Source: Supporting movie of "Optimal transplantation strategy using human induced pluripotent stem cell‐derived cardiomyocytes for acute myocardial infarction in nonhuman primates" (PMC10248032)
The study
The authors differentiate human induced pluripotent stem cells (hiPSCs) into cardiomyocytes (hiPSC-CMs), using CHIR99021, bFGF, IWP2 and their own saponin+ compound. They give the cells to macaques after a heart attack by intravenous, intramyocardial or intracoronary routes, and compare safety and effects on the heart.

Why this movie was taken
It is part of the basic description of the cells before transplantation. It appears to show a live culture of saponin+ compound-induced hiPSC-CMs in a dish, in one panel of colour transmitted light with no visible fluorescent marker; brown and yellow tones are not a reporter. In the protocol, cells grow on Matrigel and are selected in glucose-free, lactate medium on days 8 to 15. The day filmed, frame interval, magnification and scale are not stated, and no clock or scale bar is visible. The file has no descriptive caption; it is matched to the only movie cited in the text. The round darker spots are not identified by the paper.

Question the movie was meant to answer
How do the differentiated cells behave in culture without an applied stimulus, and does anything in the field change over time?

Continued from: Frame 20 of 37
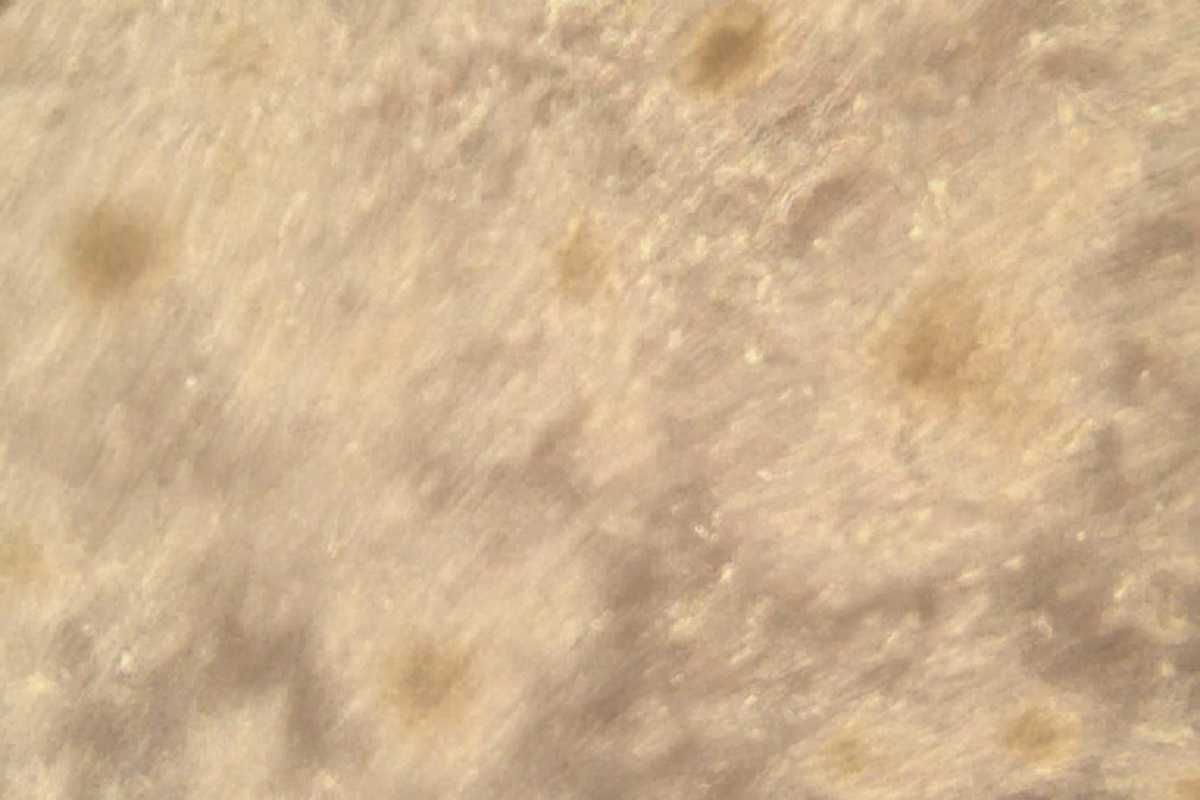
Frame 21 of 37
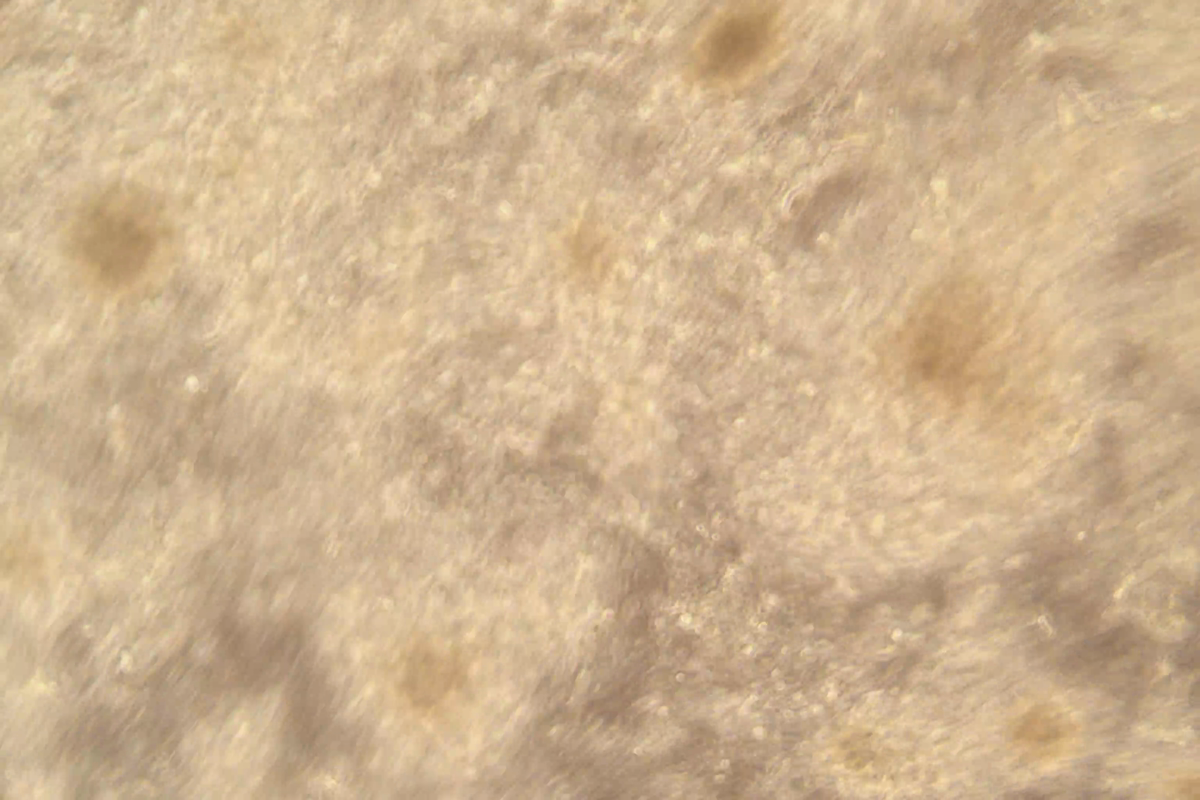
The left side of the sheet now completes its inward stroke while the centre and right begin to recoil, most simply because joined cardiomyocytes are at different points in the same beat. The left mound moves toward the upper right, as the central and top mounds turn back the same way and the right-hand and lower-right mounds move right and slightly upward. The lower-left and left-edge mounds barely move, and refractile bodies on the left hold their places. The sheet as a whole has already begun to widen.

This repeats the second step of frames 10 and 18, so a late left stroke recurs at least three times, which makes its delay in frame 20 look less like a sampling accident. Later calcium-triggered activation could cause it, but so could a soft left side pulled along passively.

Upper-left and central tissue has become granular, so it has probably slowed near a turning point, while the far right stays streaked. The right-hand mound darkens further as recoil starts, so its density peaks after the sheet's shortening.

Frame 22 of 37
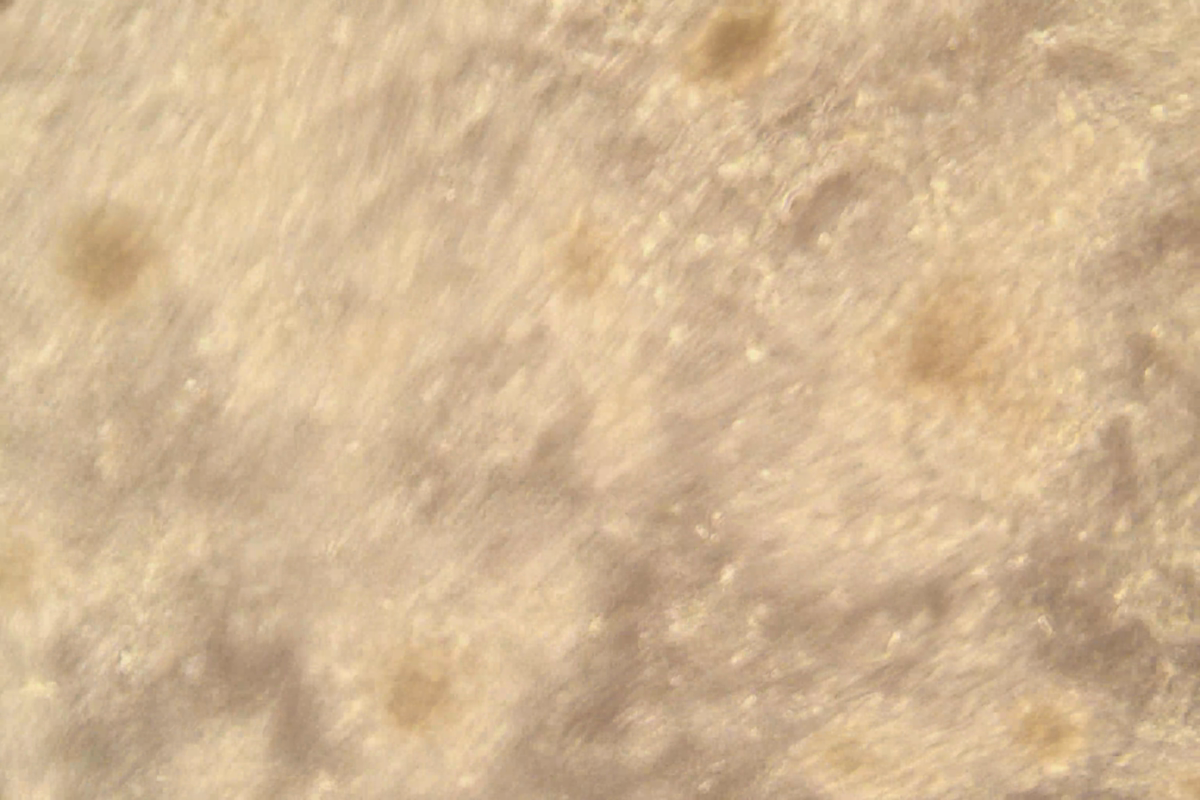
The left side of the sheet now joins the recoil that the centre and right had already begun, most simply because its cardiomyocytes relax later and stored elastic tension draws the tissue back out. The left, left-edge and lower-left mounds move toward the lower left, while the lower-right mound and the right-edge folds shift clearly right. The top and right-hand mounds are almost still, and the central mound has turned back toward the lower left, by about half as much as the left one. Refractile bodies on the left stay put.

Upper-left and central tissue, granular at its turning point, is streaked again and probably moving fast, while the upper right has become granular and has probably slowed. The same staggered stroke and recoil appeared in frames 10–11 and 18–19, so the left lag recurs across both phases; later activation or a softer, passively pulled left side could each produce it.

The right-hand mound pales and narrows only now, supporting darkening that outlasts shortening and making frame 5 less of an exception.

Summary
The hiPSC-derived cells form a dense, mechanically joined sheet that repeatedly shortens and recoils with no stimulus applied. In other hiPSC-cardiomyocyte cultures, coupled membrane and calcium clocks drive spontaneous firing (PMC13466060), calcium release lets myosin pull on actin, gap junctions share excitation, and calcium removal lets the tissue relax. Here only the resulting movement is visible.

The sheet lengthened through frames 1–3. Mounds on opposite sides then converged on arriving at frames 4, 7, 9, 12, 15, 17 and 20, and separated in 4–5, 7–8, 9–11, 12–13, 15–16, 18–19 and 20–22. Between these came intervals with little net change (5–6, 13–14, 17–18), when one side had turned before the other. The same alternation runs on to frame 37. The area in view changes by about 5% per cycle. The left side travels furthest; the right-hand mound moves least, about half as far, and the central mound swings freely. Fixed refractile bodies ruled out a shifting dish, and changing streaks marked fast-moving tissue. Mounds return almost exactly to earlier positions (frames 1 and 31), so the sheet neither tore nor drifted. My notes stop at frame 22, but the positions were followed to frame 37. With no clock, times are frame numbers only.

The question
Largely answered. The field clearly changes: the sheet moves rhythmically without an applied stimulus, and spontaneous cardiomyocyte beating is the simplest explanation. Convergence followed by separation is clearest in frames 3–5, 6–8, 14–16 and 33–35. Frames 11, 18 and 22 show the left mound out, in and out again. I saw no lasting change in sheet layout or obvious cell loss to the end.

The movie does not give beat rate in seconds, calcium cycling, conduction, force, purity or maturity, or show a benefit from the saponin+ compound. Which cells contract and which are pulled also remains unresolved.

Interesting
1. All 37 frames fit one repeating cycle of about 2.73 frames, and similar phases return after 8, 11, 19 and 30 frames. The beat therefore looks steady over about 13 cycles. Fairly sure of the regularity, but a faster beat, for example one every 1.58 frames, would look the same and would reverse the apparent order of events. Shortening appears somewhat faster than lengthening, which weakly favours the slower reading. Fast imaging with a known interval would test this.

2. Regions keep fixed phase differences. The left mound reaches its innermost position about a quarter cycle after the right-hand mound, but the lower-left tissue and the right-edge folds turn nearly together, so this is not a simple right-to-left wave. The lag looks intermittent only because sampling falls at different points of the cycle. Its cause is open: on rigid dishes, neighbouring patches can contract differently despite identical action potentials, and modelling points to uneven cells and adhesion (PMC9299844). Optical voltage and calcium mapping, local stiffness measurements, a soft substrate and a gap-junction blocker could separate these.

3. The right-hand mound darkens and broadens once per cycle, most strongly late in shortening and early in recoil, and is palest around the end of lengthening and the start of the next stroke. That the change repeats is fairly secure; whether it is thickening, a focus shift or blur is not. Fast volumetric imaging, with and without a myosin inhibitor such as blebbistatin, would test this; cardiac troponin and viability staining would show whether the mounds are living cardiomyocytes or carried clumps.

